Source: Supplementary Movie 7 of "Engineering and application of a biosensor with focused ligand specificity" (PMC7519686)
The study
The authors work on a fluorescent biosensor for amino acids in the bacterium Corynebacterium glutamicum. It is built on the transcriptional regulator LysG, known from earlier work to detect the basic amino acids lysine, histidine and arginine. They study which amino acids switch on the original sensor and an engineered variant.

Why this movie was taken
It is one of eight movies following single cells in microfluidic chambers. The title card names the strain: ATCC 13032 ΔlysEG pSenLys, which lacks its own lysE and lysG genes and carries the original sensor with wild-type LysG. Cells grow first in CGXII medium with glucose; in the dipeptide experiments the medium is then switched to one with 3 mM dipeptide. Which dipeptide, if any, was used here is not known from the text or the title card. Phase contrast is grey; yellow is the reporter EYFP, made when the lysE promoter is active. Single-layer chamber, 50 × 50 µm, about 1 µm high. Images were recorded every 10 min; the clock shows hours. Scale bar 10 µm.

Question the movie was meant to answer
How do growth and EYFP signal behave over time in this strain, and how do individual cells compare?

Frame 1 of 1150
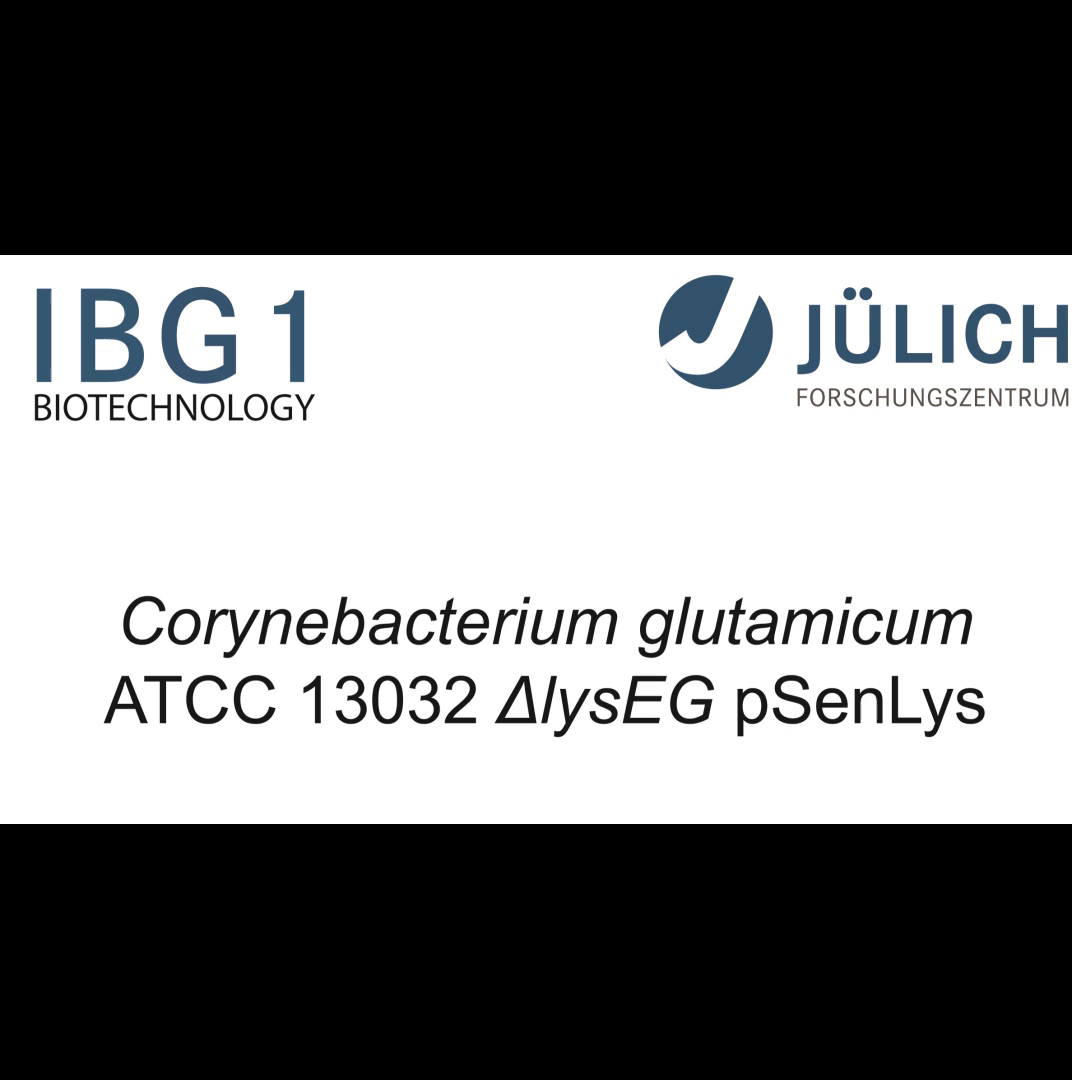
Corynebacterium glutamicum normally protects itself from an excess of basic amino acids with a two-part circuit: the regulator LysG binds lysine, arginine or histidine inside the cell and switches on lysE, whose product exports lysine and arginine. The title card shows only the strain, ΔlysEG carrying pSenLys, in which that circuit has been rewired. The chromosomal exporter and regulator are gone, and the plasmid supplies wild-type LysG and couples the lysE promoter to EYFP. Without LysE, basic amino acids that enter or are released from dipeptides should leave less readily, so a cytoplasmic rise should reach LysG and persist. In other work, dipeptides are used because cells take them up and cleave them internally, which raises the amino acid pool quickly.

EYFP will report promoter activity with a lag for synthesis and maturation, and because it is probably stable, brightness will also depend on dilution by growth. These rods elongate at their poles and divide by snapping apart, so a chamber about 1 µm high should hold their descendants in one layer, allowing sisters to be compared.

No cells are visible yet, so their starting number, growth and reporter state are unknown, as is whether a dipeptide will be given.

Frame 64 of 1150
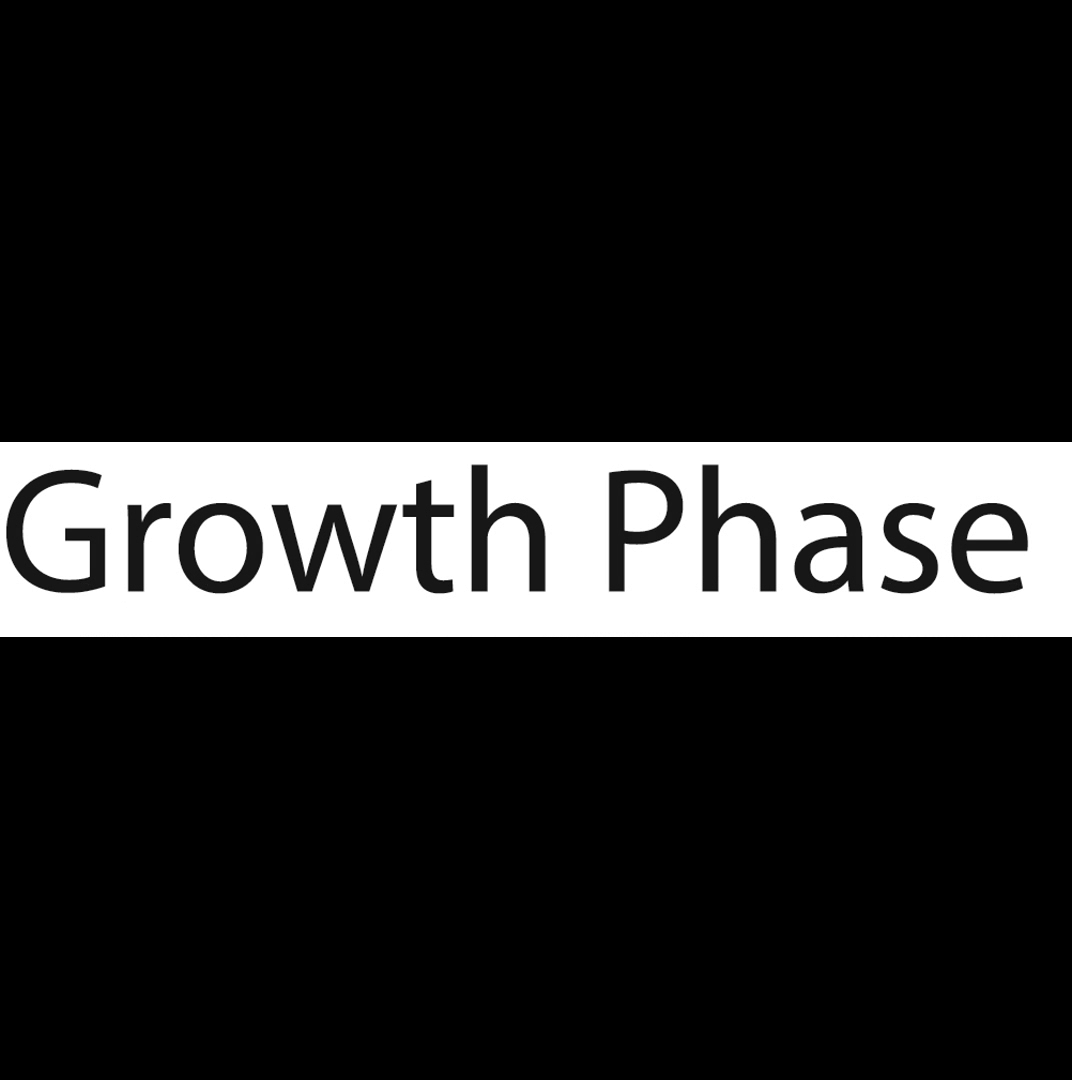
The cells are about to be shown in their growth phase, as a second title card announces, which by the study's design means CGXII medium with glucose and no added dipeptide. Under these conditions the bacteria must make their own lysine, arginine and histidine, and feedback control, such as lysine with threonine inhibiting aspartate kinase in the wild-type ATCC 13032 background, normally keeps those pools small. LysG should then rarely be loaded with an effector, so I expect little EYFP, although the missing exporter could let the pools drift upward and give some background signal. This phase therefore serves as the baseline for both growth rate and reporter.

A separately named growth phase suggests that another phase follows, probably a medium switch, but the card does not say so. No cells have appeared, so neither growth nor promoter activity can yet be judged.

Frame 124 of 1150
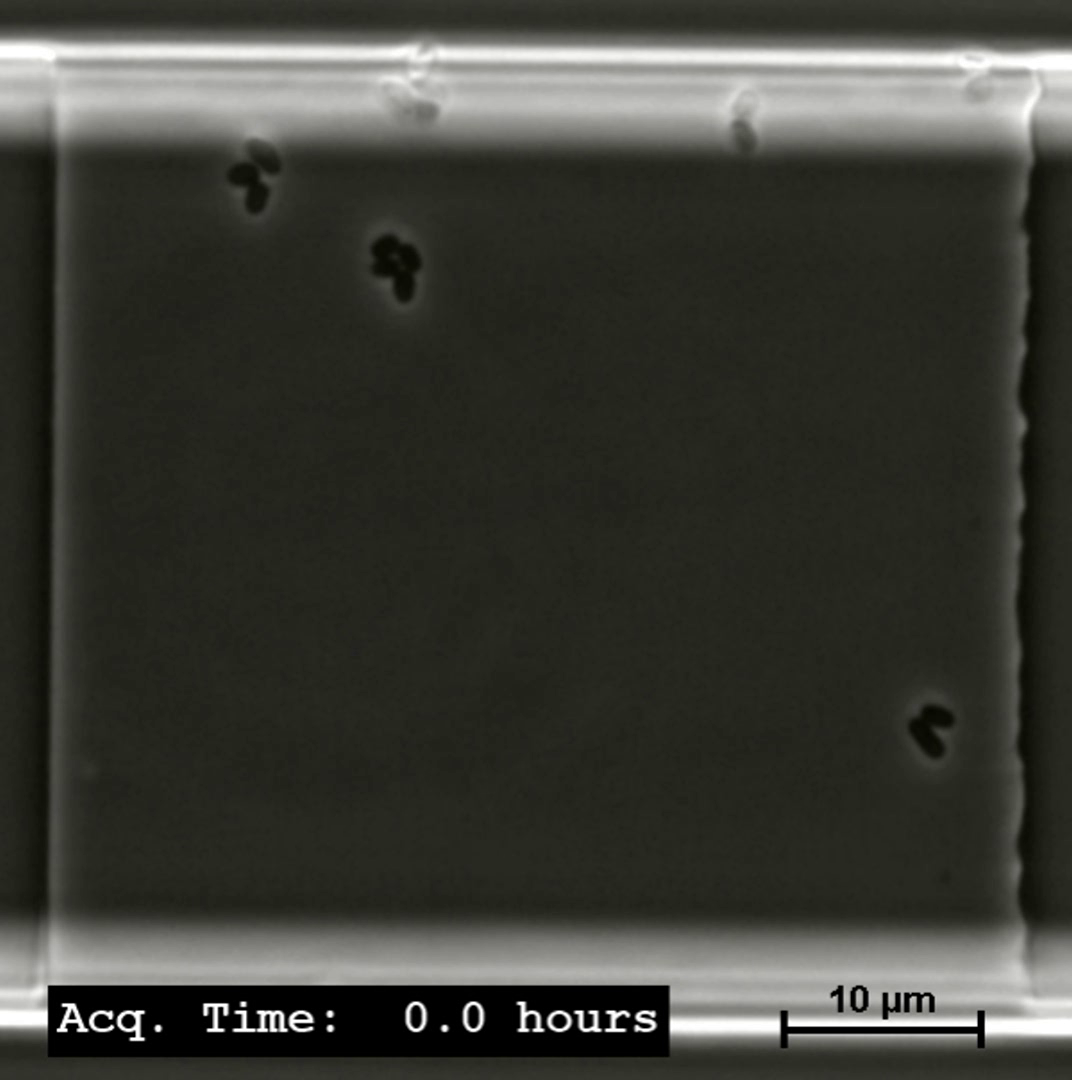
The founders of the microcolonies are now in place at 0.0 hours. They form three small groups in the open chamber, of about three, four and two cells, with a few more probable cells at one edge, where the chamber wall's optical glare makes them hard to count. The two-cell group forms a V, the posture corynebacteria take when the outer wall layer tears on one side and the daughters swing on the remaining hinge. The groups are therefore probably recent siblings still joined, although clumping during loading could look similar. The cells are short, roughly 2 µm, so most have probably divided recently or come from a slow-growing preculture.

None of the cells shows visible EYFP. This fits the expected baseline, with too little basic amino acid for LysG to activate the lysE promoter strongly despite the missing exporter, though weak expression could lie below the display threshold. A single time point cannot yet show growth.

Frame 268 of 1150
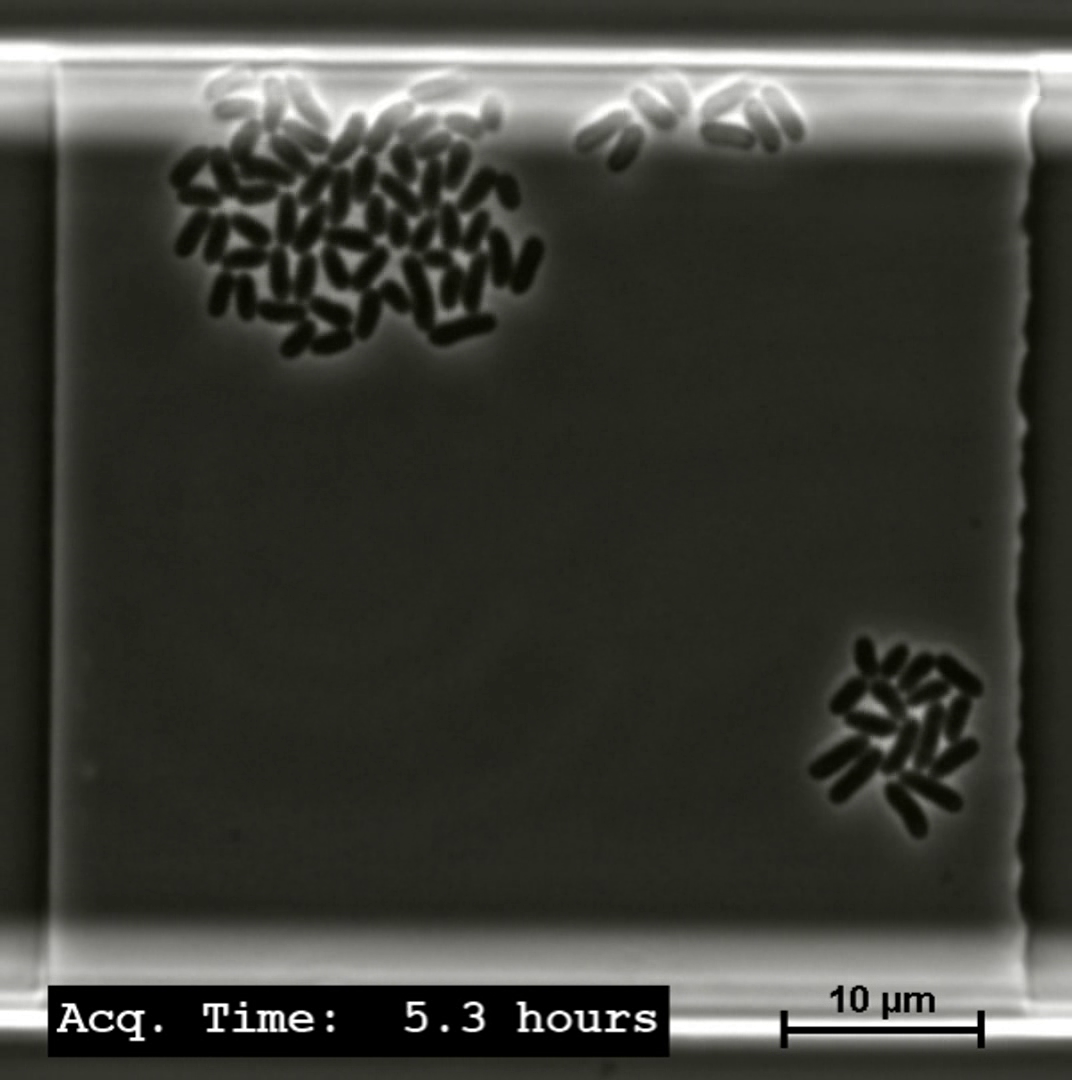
The cells have left a short lag and are now growing steadily on glucose, making their own amino acids without visibly activating LysG. During the first hour or so the founders mostly lengthened, from about 2 to 3 µm, with little division. That fits small, slow-growing cells rebuilding ribosomes and metabolism in fresh medium, and supports the earlier suspicion about the preculture.

Division then became regular. The isolated pair reached four cells by 1.7 h, about eight by 3.7 h and roughly 16 to 20 by 5.3 h, a doubling time of about 1.7 h, close to that known for healthy wild type in this medium. Losing LysE and LysG therefore imposes no obvious growth cost here. New V-shaped pairs support snapping division, and the angled daughters leave gaps within each colony. The two neighbouring groups have merged with cells at the chamber edge.

No descendant shows visible EYFP. Feedback control probably keeps the basic amino acids below LysG's threshold, while growth dilutes any weak basal reporter.

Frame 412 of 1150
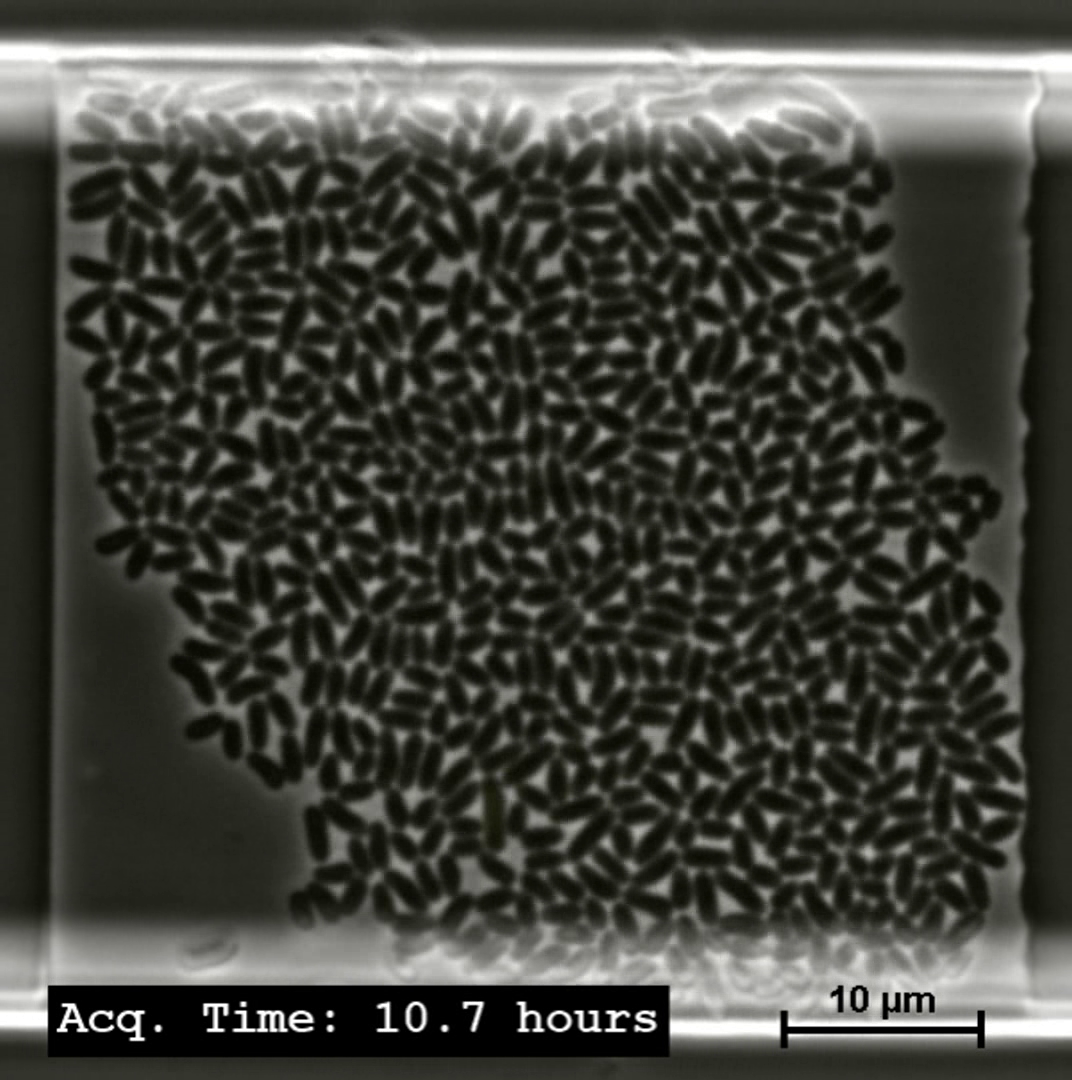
The population is still growing exponentially on glucose and has expanded from roughly 80 cells to several hundred. The isolated colony, for instance, covers about five times more area by 9.0 h than at 5.3 h, a doubling time near 1.6 h. Its area grows somewhat more slowly toward the end, but the gaps between its cells also close, so fresh medium probably still reaches the interior. Pole elongation and snapping division push neighbours outward until the colonies meet at about 9.7 h. The loose V-shaped pairs seen between them from 8.7 h had no founders there and were probably carried in by flow. They have since been absorbed, so the merged layer no longer consists of clean lineages.

LysG remains effectively silent in nearly every cell, with one exception. A long rod at the rim of the isolated colony turns faintly EYFP-positive from 9.7 h and brightens to 10.7 h, without dividing, while its neighbours push it toward an opening. Its amino acid pool may have risen, perhaps through stalled protein synthesis, or slow growth or extra plasmid copies may have let basal reporter accumulate. With neighbours in the same medium dark, a medium-wide trigger is unlikely.

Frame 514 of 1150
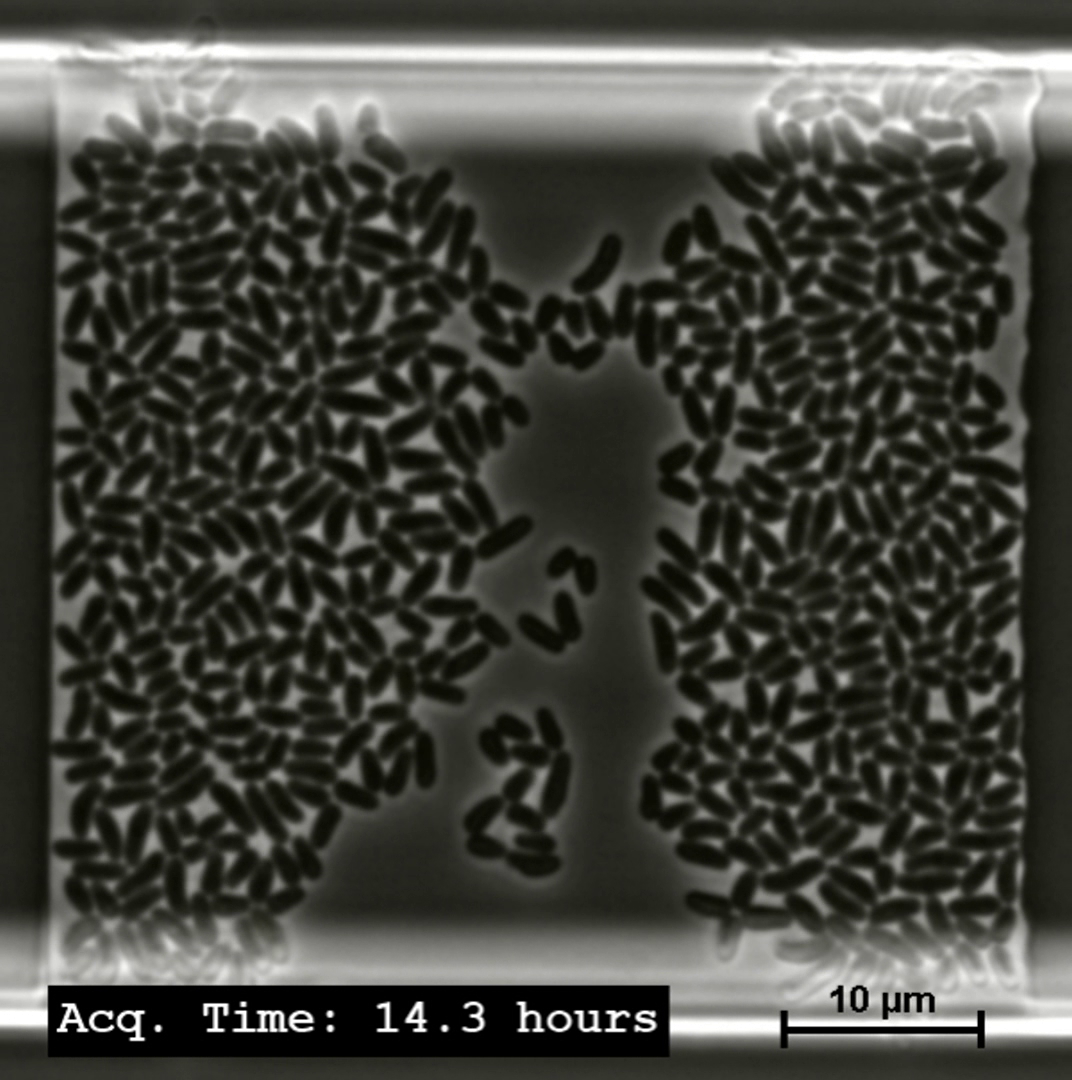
Flow has probably swept most of the population out, and the survivors are rebuilding it. The packed layer still stood at 11.3 h, but by 11.7 h only cells along the two side walls and scattered clumps remained. Lysis is unlikely, because no ghosts are left and the survivors grow at once. A crowded layer pressing into the supply channels can be dragged out, although a pressure pulse could do the same.

Regrowth shows no lag: one isolated clump goes from four cells at 11.7 h to about ten by 14.3 h, a doubling time near 2 h, with new V-shaped pairs, and the bands along the walls widen until they almost meet. The survivors are only slightly longer than the packed cells were, about 1.8 against 1.7 µm, so crowding probably limited nutrients little.

All remaining cells lack visible EYFP, so LysG stays essentially inactive and nothing suggests a dipeptide has arrived. The faint rod was last seen at an opening at 11.0 h, so it was probably pushed out before the large loss.

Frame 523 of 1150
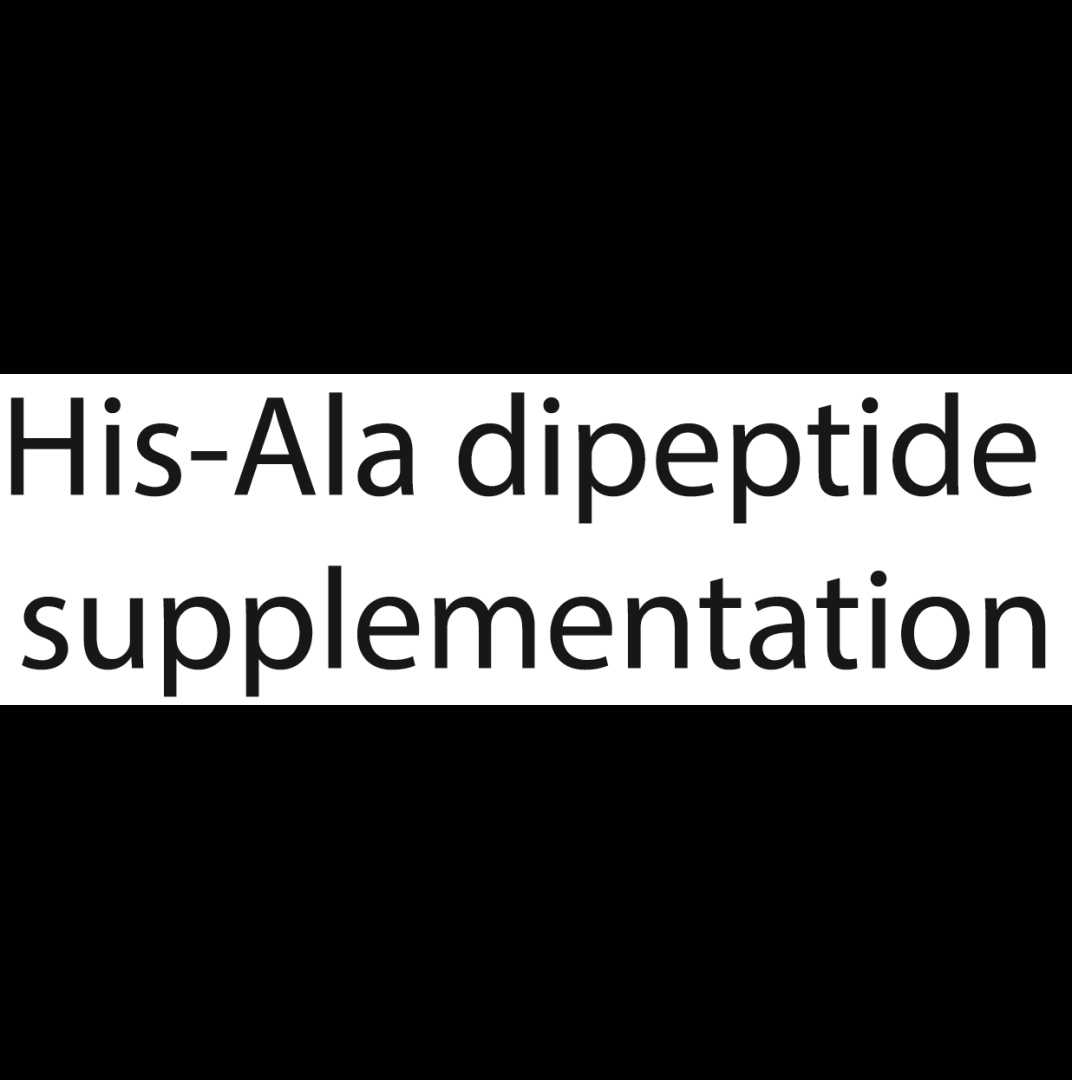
The cells are about to receive His-Ala, so the input to LysG should now be histidine. Up to 14.7 h they kept growing on glucose and nearly closed the central gap, still without visible EYFP, leaving several hundred dark cells as the baseline.

In other work, cells import dipeptides and peptidases cleave them inside. Here that would release histidine, a known LysG effector, along with alanine, which feeds readily into central metabolism through transamination. Histidine should also inhibit HisG, its own first biosynthetic enzyme, but that cannot limit a pool supplied from outside. My first note tied persistence to the missing exporter; that matters less here, because LysE is not known to export histidine.

Diffusion should carry the peptide across the chamber within minutes, so an EYFP delay of tens of minutes would mostly reflect uptake, cleavage, synthesis and maturation. Differences between neighbours would then point to cell-specific causes. No response is visible yet.

